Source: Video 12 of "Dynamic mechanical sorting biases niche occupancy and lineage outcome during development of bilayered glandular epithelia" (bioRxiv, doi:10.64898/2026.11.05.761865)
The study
The authors use mouse embryonic gland explants and organoids, live imaging and genetic perturbations to study how the outer (basal) and inner (luminal) compartments of glandular epithelia are organised, and how cell mechanics, cell position and lineage regulators such as Notch and YAP relate to each other.

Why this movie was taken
It is part of the tests of lineage-regulatory pathways, here genetic YAP activation. Two mouse mammary organoids are shown side by side in greyscale. Left, labelled WT: control (R26-rtTA;tetO-mCherry). Right, labelled YAPS127A: R26-rtTA;tetO-YAP-S127A;tetO-mCherry, which expresses constitutively active YAP when doxycycline is given. Both receive doxycycline, added at T0 (day 5 of culture). The signal is doxycycline-induced mCherry; the Methods list the line as H2B-mCherry, which marks nuclei. The Methods give light-sheet imaging every 5 min for organoids. The printed clock runs from 00:00 to 11:55 (h:min). Scale bar 50 µm according to the caption.

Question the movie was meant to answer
Does expressing active YAP change how cells behave within the organoid, including their movement, position and division, compared with control?

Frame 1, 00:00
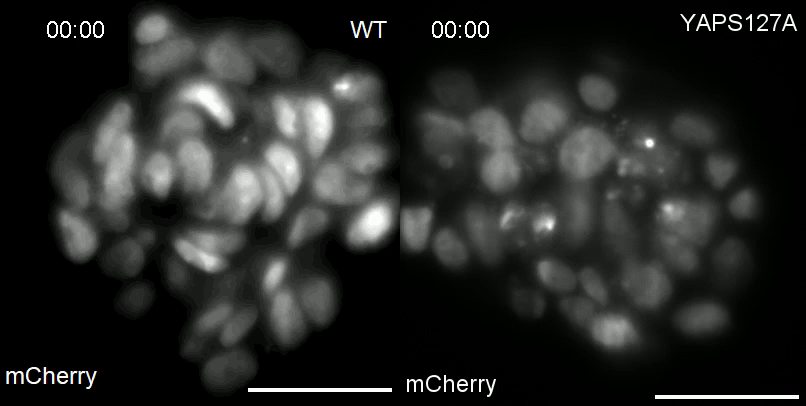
Mammary organoids rebuild the gland's two layers: basal cells, contractile and matrix-contacting, surround luminal cells, which face inward and can enclose a lumen. Cells hold or change layer through adhesion, cortical tension and lineage regulators. YAP links mechanics to transcription: LATS kinases normally phosphorylate it at S127, letting 14-3-3 proteins retain it in the cytoplasm. The S127A mutant escapes this retention, enters the nucleus more readily and drives TEAD target genes. The experiment asks whether that changes how cells move, settle and divide.

Both organoids already carry strong nuclear mCherry. Because the reporter needs hours to accumulate, doxycycline induction was probably well under way when this clock started, so this may not be a pre-YAP baseline. mCherry reports induction, not YAP activity or lineage.

The control cells form a lobed cluster with closely packed, often elongated or curved nuclei, suggesting crowded, polarised cells; dark gaps between them could be small lumens or unlabelled cells. In the YAP-S127A organoid, many nuclei are rounder and more widely spaced, and small bright specks lie inside, possibly apoptotic fragments or aggregates. With one organoid each and one optical plane, these differences may reflect starting variation. Movement and division cannot be judged yet.

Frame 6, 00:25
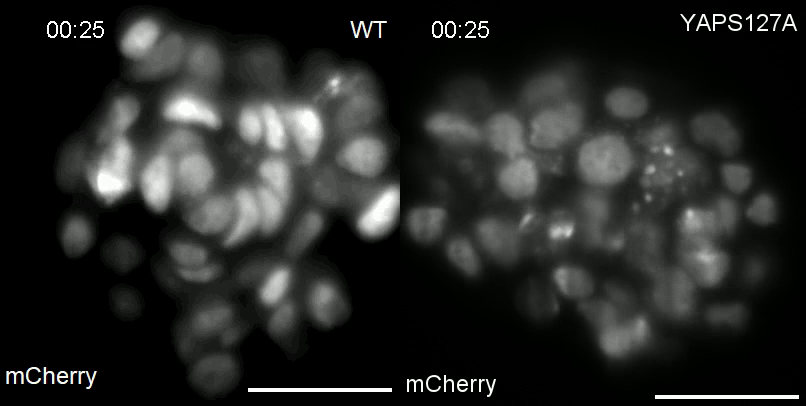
The control cells mostly keep their neighbours while their nuclei shift and change outline, as expected of a cohesive epithelium whose cells are still adjusting shape. Elongated nuclei stay ranged around a dim central space, which strengthens the idea of a polarised, rosette-like unit around a small lumen, although no apical marker confirms it. On the outer flank beside this unit, one nucleus abruptly develops a compact, bright end by 00:20. Chromatin condensing for mitosis or death could do this, as could a brighter nucleus entering the plane; no separating daughters are visible.

In the YAP-S127A organoid, most nuclei travel together by roughly half a nuclear diameter with their arrangement largely preserved, so this is mainly whole-organoid drift rather than cells exchanging places. The internal specks reshuffle within minutes but remain clustered, consistent with apoptotic debris in a cavity or inside engulfing cells. I see no clear division or layer crossing in either organoid, and 25 minutes is too short to compare motility.

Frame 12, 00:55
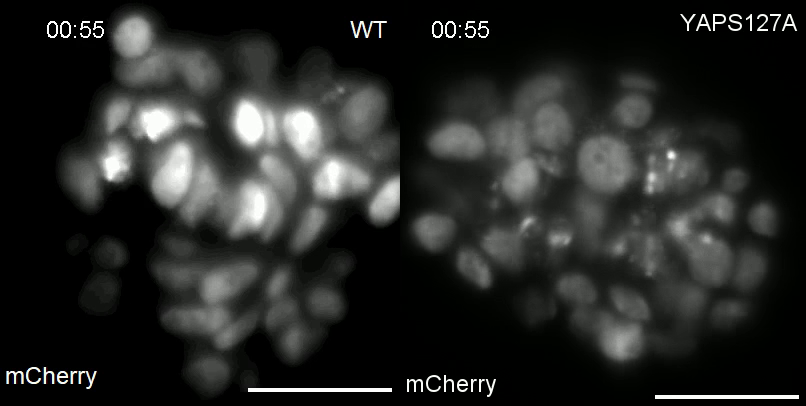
The control cells are rearranging locally within a still cohesive epithelium. Around the presumed lumen, nuclei on one side broaden, overlap and then separate again, while those opposite slide past one another, and the dim centre persists. The arched nucleus capping this space shortens from about 00:40 and by 00:55 is a ragged bright mass beside a small wedge. Cell squeezing, chromatin condensation or a second nucleus entering the plane could explain this. The flank nucleus noted earlier also becomes ragged, but neither case resolves into daughters. In the lower lobe, a stacked pair fades and elongated nuclei replace it within about 15 minutes, so cells are moving through depth or the lobe is tilting.

The YAP-S127A cells largely hold their positions now that the earlier drift has subsided. Some nuclei change outline, and internal specks reshuffle and become more evident in a second cluster, probably debris. Control cells look more mobile so far, but tissue rotation and a single plane could produce that difference.

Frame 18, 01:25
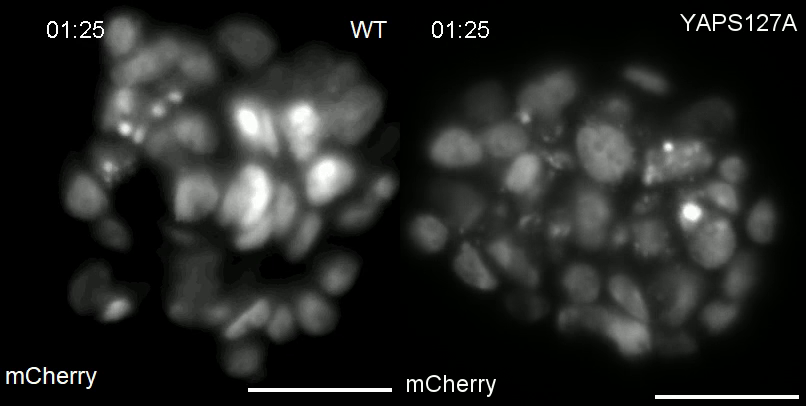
At least one control cell, and probably two, now appear to be dying by apoptosis, which settles an earlier ambiguity. The ragged mass capping the presumed lumen becomes a very bright, lobed clump at 01:00, then breaks by 01:10 into several compact bodies that spread apart and dim. This fits chromatin condensation followed by nuclear fragmentation, when caspase-activated nucleases cut DNA; mitosis would have left two matching daughters. The flank nucleus also decays into faint specks by 01:25. Mammary epithelia can clear such corpses through neighbouring cells or shed them into the lumen, but neither is visible here.

The large nucleus beside the corpse fades after 01:10, and a dark gap opens toward the lower lobe as nuclei there dim or vanish. The lobe is probably tilting out of plane, though a cavity could be expanding.

The YAP-S127A cells largely stay in place. One dense, bright body forms around 01:10-01:15 among the specks and persists, suggesting condensed chromatin or merged debris. Death-like features therefore occur in both organoids, and I see no clear division.

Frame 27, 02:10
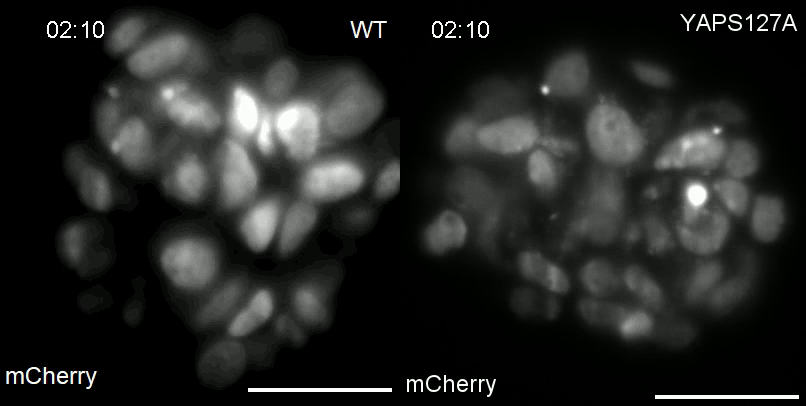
The control cells keep rearranging while staying cohesive. Where the apoptotic fragments lay, the bright bodies thin out to a few dim specks by 02:10 and intact nuclei come to lie among them. Neighbours may be closing in and engulfing debris, though fragments could also have left the plane. A large round nucleus resolves from haze beside the dark gap by 01:40 and then stays, which favours movement through depth over simple expansion of a cavity. Nearby, overlapping elongated nuclei slide apart, and by 02:10 several surround a dim centre, possibly a small lumen or a rosette.

The YAP-S127A cells mostly keep their positions, with subtler shifts among neighbours. The dense body persists against a large nucleus that appears hollowed or indented by 02:10, as an engulfed corpse or vacuole might cause. In the speckled cluster, a smoother nuclear profile emerges as specks become fewer, so a nucleus probably entered the plane there. Control cells again look more mobile, but no clear division appears in either organoid.

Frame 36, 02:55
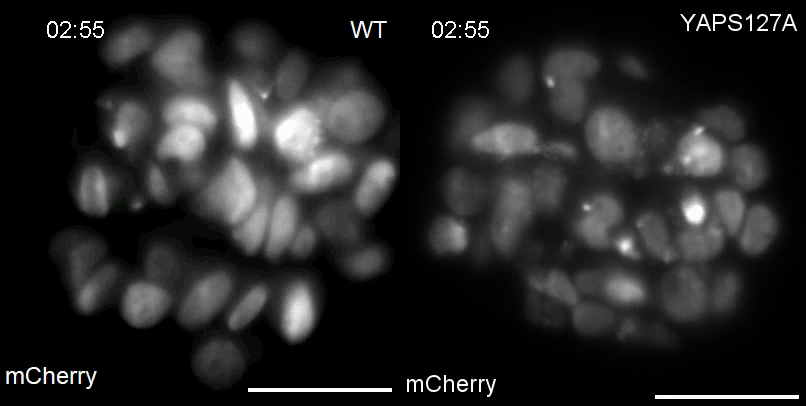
The control cells now border an elongated, nucleus-free cleft, which strengthens the case for a lumen or a fold between lobes over simple tilting. The gap joins up and lengthens between 02:40 and 02:55, with a row of nuclei on its outer side and closely paired, elongated nuclei pointing into it from the other. Polarised cells around a cavity could look like this, though no apical marker confirms it. The large round nucleus I described as staying fades by 02:50 while others fill the row, so movement through depth continues. Near the earlier corpse site, a nucleus curls into a C by 02:30 and ends as an indented crescent, as squeezing or an engulfed vacuole might cause. One bright nucleus looks grainy and ragged by 02:55, possibly condensing chromatin.

The YAP-S127A cells mostly hold their places. The dense body persists beside its indented nucleus, and a second, smaller one brightens nearby from 02:20, suggesting more death-related debris. Several hazy nuclei sharpen, so this organoid also shifts in depth. I see no clear division in either.

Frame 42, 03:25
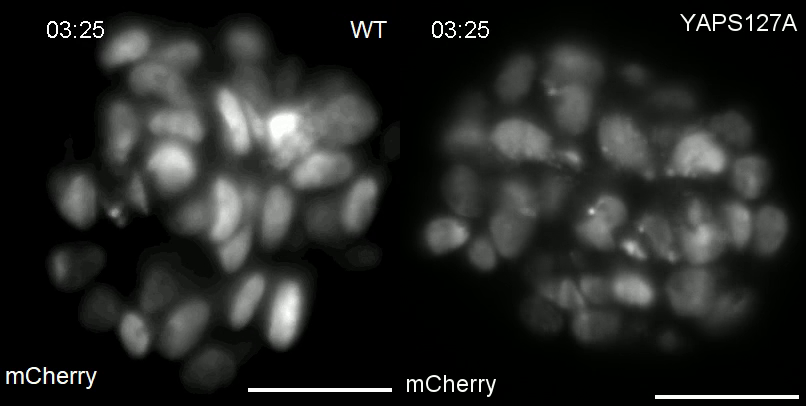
The control cells keep sliding past one another along the cleft, which stays open and nucleus-free. Of the two paired nuclei pointing into it, one slips beneath its larger neighbour while the other stays behind. That angular neighbour resolves by 03:15 into a bright crescent over a dimmer profile, so it was probably two overlapping nuclei. The outer row shifts slightly away and its round nucleus shrinks in section, consistent with cavity expansion or tilt. The indented nucleus rounds up as its notch fills, favouring transient squeezing over a stable engulfed vacuole, although rotation could also do this. The grainy nucleus gathers into a very bright clump with a ragged remainder by 03:25; this looks like condensing or dying chromatin, but overlap is possible and no daughters appear.

The YAP-S127A cells still mostly hold their places. The long-lived dense body loses its brightness within 5-10 minutes, so it broke up or left the plane; the smaller one persists and elongates. I see no clear division in either organoid.

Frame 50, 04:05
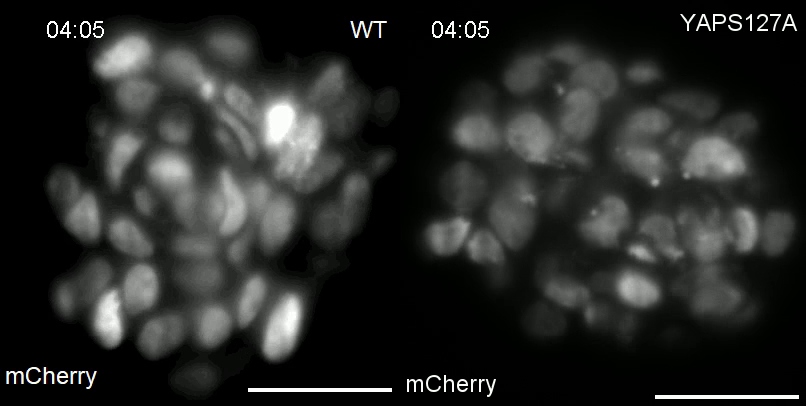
The control cells now fill much of the nucleus-free cleft, which weakens my reading of it as a lasting lumen. Haze gathers there from 03:40, and by 04:00 two flattened nuclei lie stacked inside while fuller nuclei appear along the outer row. Coordinated arrival across the lobe suggests tilting or collective movement through depth. The stacked pair could be recent daughters, but no condensed plate or separation precedes them. At the old corpse site, the last specks give way to an intact nucleus by 03:40, so debris was cleared or left the plane. The very bright clump becomes smoother and more compact beside its grainy partner, without splitting; pyknosis is likelier than mitosis. Nearby, an elongated nucleus narrows to a curved sliver, as squeezing or a shift in section could cause, and a compact bright body appears by 04:00.

The YAP-S127A cells again mostly hold position. One nucleus blurs and is replaced by two stacked profiles by 04:00; without visible chromosome condensation, overlap in depth is likelier than division. The arched nucleus fills its notch, so that indentation was temporary or section-dependent.

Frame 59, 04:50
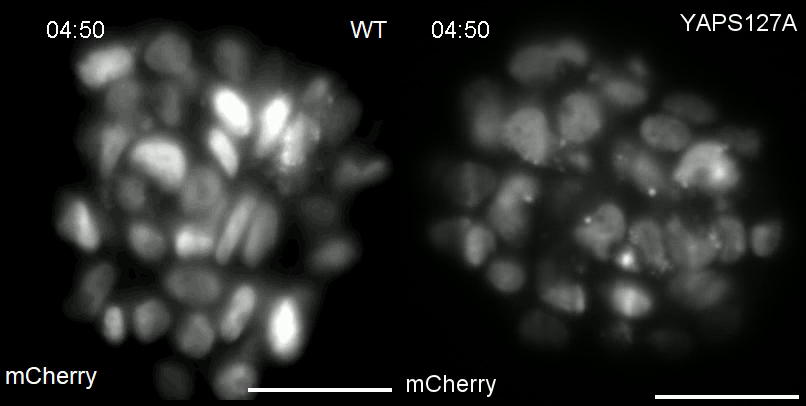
The control cells keep sliding past one another and through depth, and this now revises one reading of cell death. The very bright clump stretches with a pointed tip by 04:20 and is a smooth, elongated profile by 04:50, so my pyknosis call looks weaker; it may be an intact, strongly labelled nucleus. Its grainy partner instead breaks into brighter granules with specks beyond, which fits chromatin fragmentation in a dying cell, although debris lying over an intact nucleus could look the same. On the clump's other side, the narrow slivers give way by 04:30 to two plump nuclei, favouring a changing section or rotation over lasting squeezing. In the centre, the crescent slips down its round neighbour's flank and is lost by 04:50, while two elongated nuclei align side by side, as closely packed epithelial cells would. The flattened nucleus in the cleft brightens and shortens without splitting.

The YAP-S127A cells still mostly hold position. A compact body brightens from 04:20 and persists, probably debris, and the arched nucleus notches again, so its indentation recurs. I see no clear division in either organoid.

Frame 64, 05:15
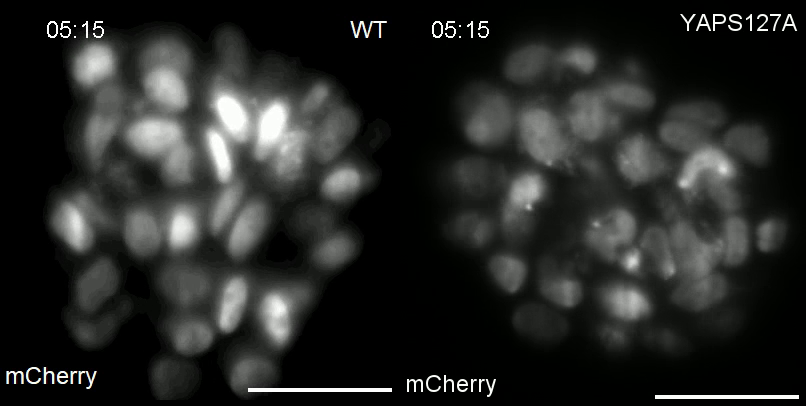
The control cells keep repacking through depth without losing cohesion. The arched nucleus grows a tail along its flank from 05:00, and by 05:15 this resolves into a second nucleus tucked beneath it. As no condensation precedes this, a neighbour sliding into the plane is likelier than division. The flattened nucleus in the cleft becomes a plump oval, and the paired elongated nuclei shear past each other, while two at the lower flank fade by about 05:05. The grainy nucleus stays in one piece as its bright granules soften, so my chromatin-fragmentation reading is now less secure. At the lower edge, the brightest nucleus dims and turns mottled by 05:15, perhaps early condensation or just a new section.

Most YAP-S127A cells still hold position, but one on the flank may be starting to die. One end of its nucleus, beside a long-standing bright speck, brightens abruptly at 04:55 and stays bright over a dimmer remainder. Chromatin condensing early in apoptosis would do this, as would a brighter nucleus sliding over it. The arched nucleus deepens its notch into a thin horseshoe, consistent with pressure from a vacuole or engulfed body, though section tilt could contribute. A rounder nucleus resolves in the speckled cluster, and the compact debris persists. Neither organoid shows a clear division.

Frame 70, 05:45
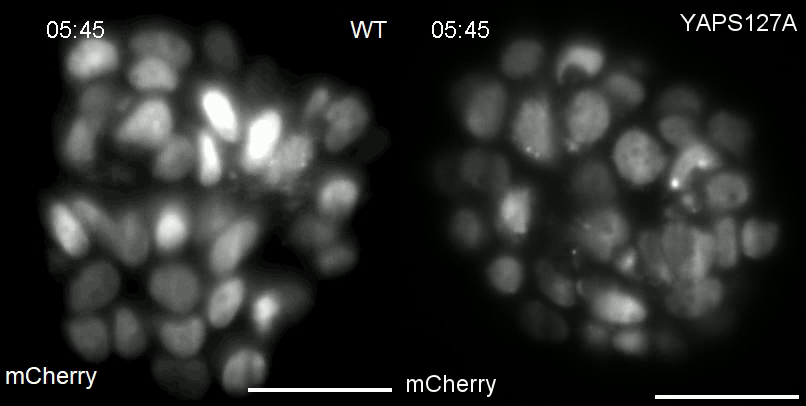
The control cells keep repacking, and the lobe is now parting along a nucleus-poor band. The second nucleus under the arched one separates into a distinct round profile by 05:45 while the arched nucleus becomes wedge-shaped, supporting a neighbour sliding into the plane over division. One of the paired elongated nuclei fades by 05:40, which clears the band further; it may be a fold or lumen, or cells may simply have left the plane. A thin curved profile at the lower edge is replaced by two plump nuclei from about 05:25, again without preceding condensation. The mottled nucleus nearby shrinks to a compact bright core, so chromatin condensation is possible, but so is a shrinking section.

The YAP-S127A cells show more local change than before. The flank nucleus loses its dim remainder by about 05:35 and becomes a compact, bright, uneven body, which strengthens the case for a dying cell. The horseshoe nucleus narrows as a neighbour becomes distinct beside it, and a second nucleus, at the periphery, curves around a dark hollow, consistent with pressure from a vacuole or engulfed body. A large nucleus sharpens to show small dark spots, probably nucleoli, where chromatin is sparse, so it is in interphase. Neither organoid shows a clear division.

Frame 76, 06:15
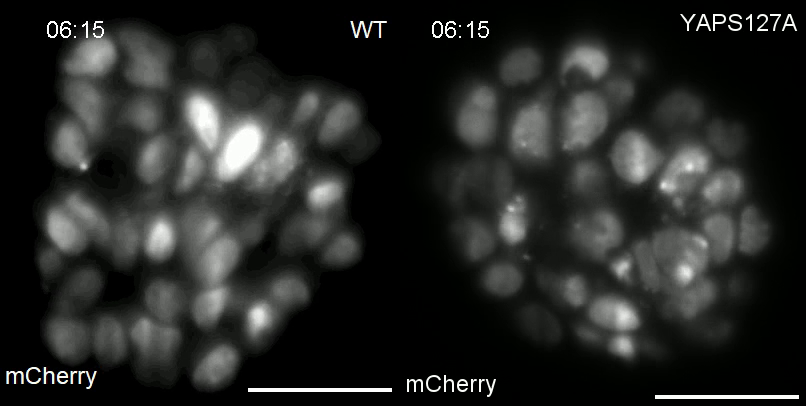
The control cells keep repacking, and a rounded, nucleus-free space opens in the upper lobe. The wedge-shaped nucleus capping it narrows into a tailed profile at 06:00 and fades by 06:10, while neighbours remain arranged around the gap. A small lumen, an unlabelled cell or a changing section could each produce this. A bright speck sharpens on a gap-facing nucleus from 06:05, possibly debris. The brightest nucleus travels most of a nuclear diameter toward its elongated partner, further than some neighbours, so local sliding adds to a general shift of that flank.

Most YAP-S127A cells hold position, but death-like changes are more evident. The condensed flank nucleus turns ragged from 05:55 and is smaller with separate specks by 06:15, as fragmenting chromatin would be, though nearby debris could overlap it. A compact bright body appears in the crowded cluster at 06:05 and persists. The peripheral nucleus keeps its hollow, consistent with a lasting vacuole or engulfed body, whereas the inner arched nucleus fills out again. Neither organoid shows a clear division.

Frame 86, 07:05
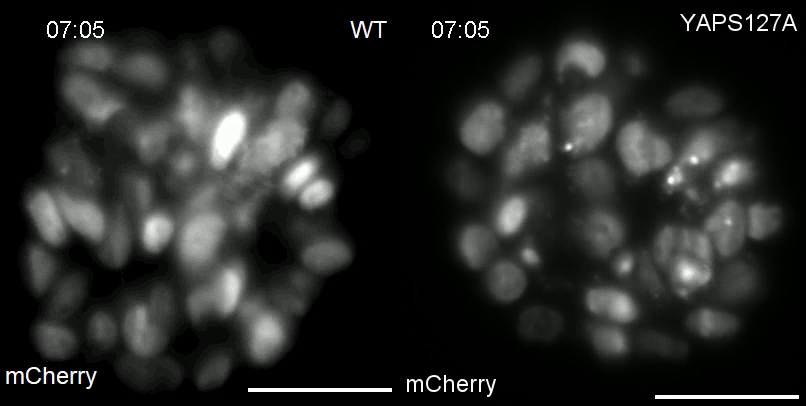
Two control cells at the outer flank come to lie side by side, an arrangement that mimics division. The first nucleus, bean-shaped by 06:30, keeps much the same size and brightness while a dimmer partner appears beside it at 06:40 and brightens to match by 07:05, leaving two parallel bars like the sister chromatin masses of anaphase. A dividing nucleus would have condensed first and shared its chromatin out; here a whole second nucleus is added, so a neighbour sliding into the plane is much likelier. Below the pair, a dark space becomes rounder and ringed by nuclei, perhaps a small lumen, while haze and nuclei enter the earlier upper gap. Bright granules flare beside the grainy nucleus at 06:30 and vanish by 06:50, suggesting debris passing through the plane rather than progressive fragmentation.

Most YAP-S127A cells hold position. The ragged flank nucleus fades by 06:40 and a smooth oval one replaces it, so the probable corpse was cleared, displaced or left the plane. The compact body in the crowded cluster peaks at 06:30-06:40, then becomes a dimmer irregular patch, consistent with debris breaking up or shifting depth. The peripheral nucleus keeps its hollow. I see no division here.

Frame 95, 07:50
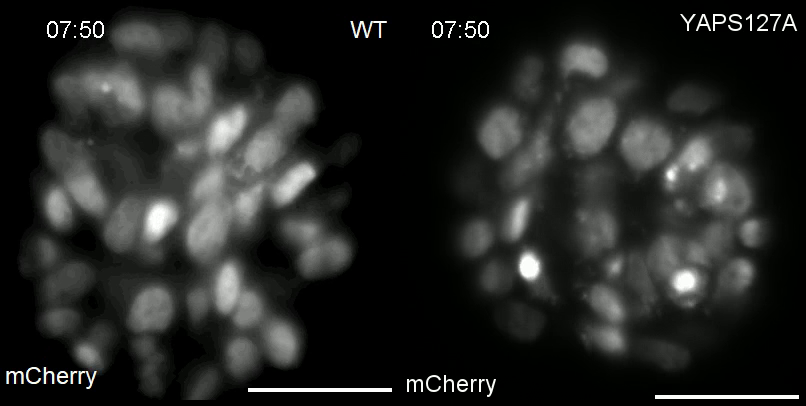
A control cell at the lower margin has entered mitosis, the first convincing case in this movie. Its large, dim nucleus swells around a hollow by 07:35, breaks up into many separate granules at 07:40 as condensing chromosomes would, and by 07:45-07:50 is a narrow, lumpy column spanning the cell, as a metaphase plate seen on edge would be. Apoptotic fragments would be expected to scatter or round up rather than line up, though no separation has yet occurred. The outer-flank pair supports sliding over division: one bar enlarges into a single elongated nucleus while its partner fades by 07:35. The brightest nucleus dims, splits into two parallel bars by 07:40, then looks single again, suggesting overlap or a groove. The upper nucleus-free space reopens, ringed by nuclei.

Two dense, very bright bodies have formed in the YAP-S127A organoid, its clearest death-like events so far. One grows steadily from about 07:05 beside a nucleus that narrows to a slim profile. The other flares in the crowded cluster from 07:30 and by 07:50 is a smooth ball inside a dark halo with a faint rim, as a pyknotic corpse in a shrunken cell or a neighbour's phagosome would look. With no membrane or caspase marker, I cannot distinguish these, or say whether active YAP is responsible. Most nuclei around them stay put.

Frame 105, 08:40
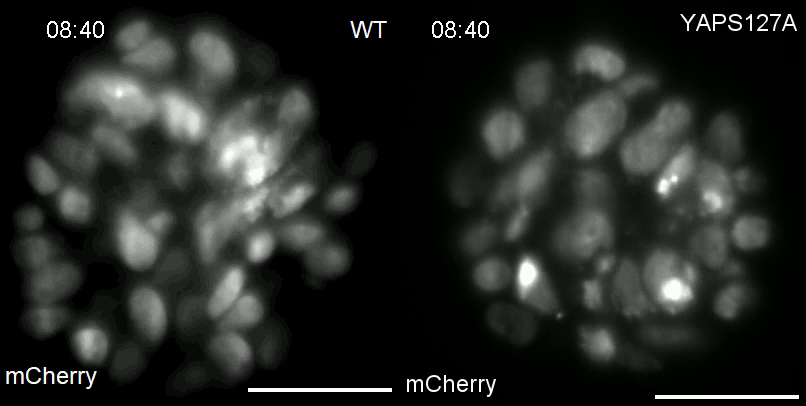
A control cell at the lower margin completes the movie's first clear division. At 07:55 its lumpy plate is gone and two thin, parallel bars flank the emptied space, about two nuclear diameters apart, so sister chromatids separated within one 5-minute step, some 15 minutes after the chromosomes became visible. The bars thicken by 08:00 and are rounder, dim nuclei by 08:15, as chromatin decondenses; one overlaps a neighbour, so its final outline is uncertain. Both daughters stay at the margin. Higher up, bright granules gather in the crowded flank from 08:15, peak around 08:25-08:30 and merge into a broad, lobed mass by 08:40. Apoptotic fragmentation or engulfed debris fits, but overlapping nuclei could contribute. A bright nucleus slims while a plump one grows beneath it from 08:00 without condensation, so this is replacement in depth.

In the YAP-S127A organoid, both dense bodies last through these 50 minutes, as corpses awaiting clearance might. One sits at the end of a dimmer, tapering profile; the other loses its halo and comes to overlap a large round nucleus, consistent with engulfment but equally with overlap in depth. A lower nucleus becomes ragged by 08:25, possibly another dying cell. Near the speckled cluster, a round nucleus lengthens into a two-lobed profile, probably two overlapping nuclei. Most others hold position, and I see no clear division here.

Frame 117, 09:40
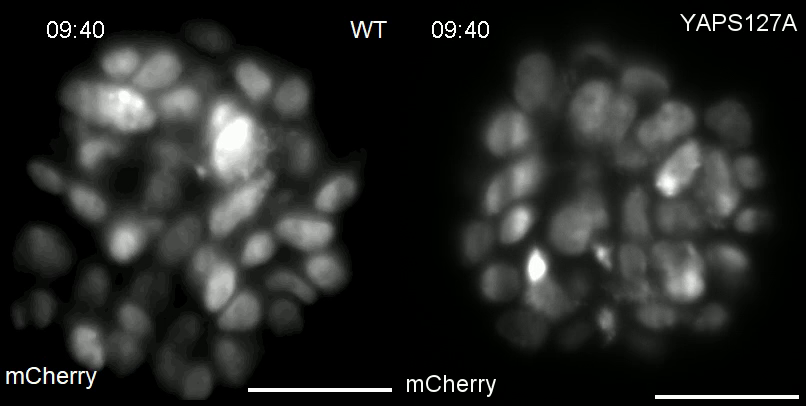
The control cells seem to be carrying an intact nucleus past debris, which weakens my idea that the granular mass was one fragmenting nucleus. From 08:50 a smooth, very bright nucleus emerges within it and enlarges to a full oval by 09:20, while granules shrink to specks along its flank. Debris beside or inside a neighbouring cell fits; engulfment is unproven. The adjoining granular streak likewise resolves into a smooth, spindle-shaped nucleus. Another nucleus brightens until 09:00, then broadens and fades without daughters, favouring movement through depth. The upper nucleus-free space persists.

In the YAP-S127A organoid, one dense body persists but becomes pointed, while the other softens from 09:00 into a patch within a textured nuclear profile, consistent with corpse breakdown or a changing section. The speckled end of an elongated nucleus also smooths. Nuclei appear within the dark central area from about 09:10, so cells are entering this plane or the organoid is tilting; this hour shows less positional stability than before. Neither organoid shows a clear division.

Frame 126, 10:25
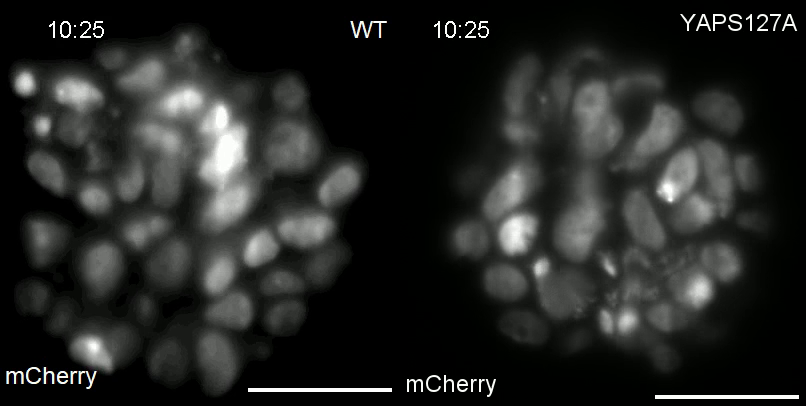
A control cell beside the upper nucleus-free space probably dies rapidly, the clearest apoptosis-like sequence since the early corpse. Its nucleus brightens and rounds by 10:10, shrinks to an angular, compact shape at 10:15, then is gone by 10:20, leaving faint fragments and rim-like profiles. By 10:25 two bright, unequal bodies lie at the outer flank, roughly two to three nuclear diameters away. Violent blebbing can scatter apoptotic bodies outward, but I cannot trace these bodies back to that nucleus. Mitosis could also begin with rounding, yet no plate or matched daughters follow, unlike the division seen at 07:40-08:00. Elongated nuclei now occupy much of the upper space, weakening my lumen reading, and others fill the lower cleft, so cells are still moving through depth.

In the YAP-S127A organoid, the pointed dense body shrinks and dims from 09:50, consistent with corpse breakdown or leaving the plane. Specks spread through the crowded cluster, and a second compact body appears beside an existing one, probably debris rather than a dividing pair. A thin crescent nucleus caps a rounded hollow, as a vacuole could produce. Most surrounding nuclei hold position.

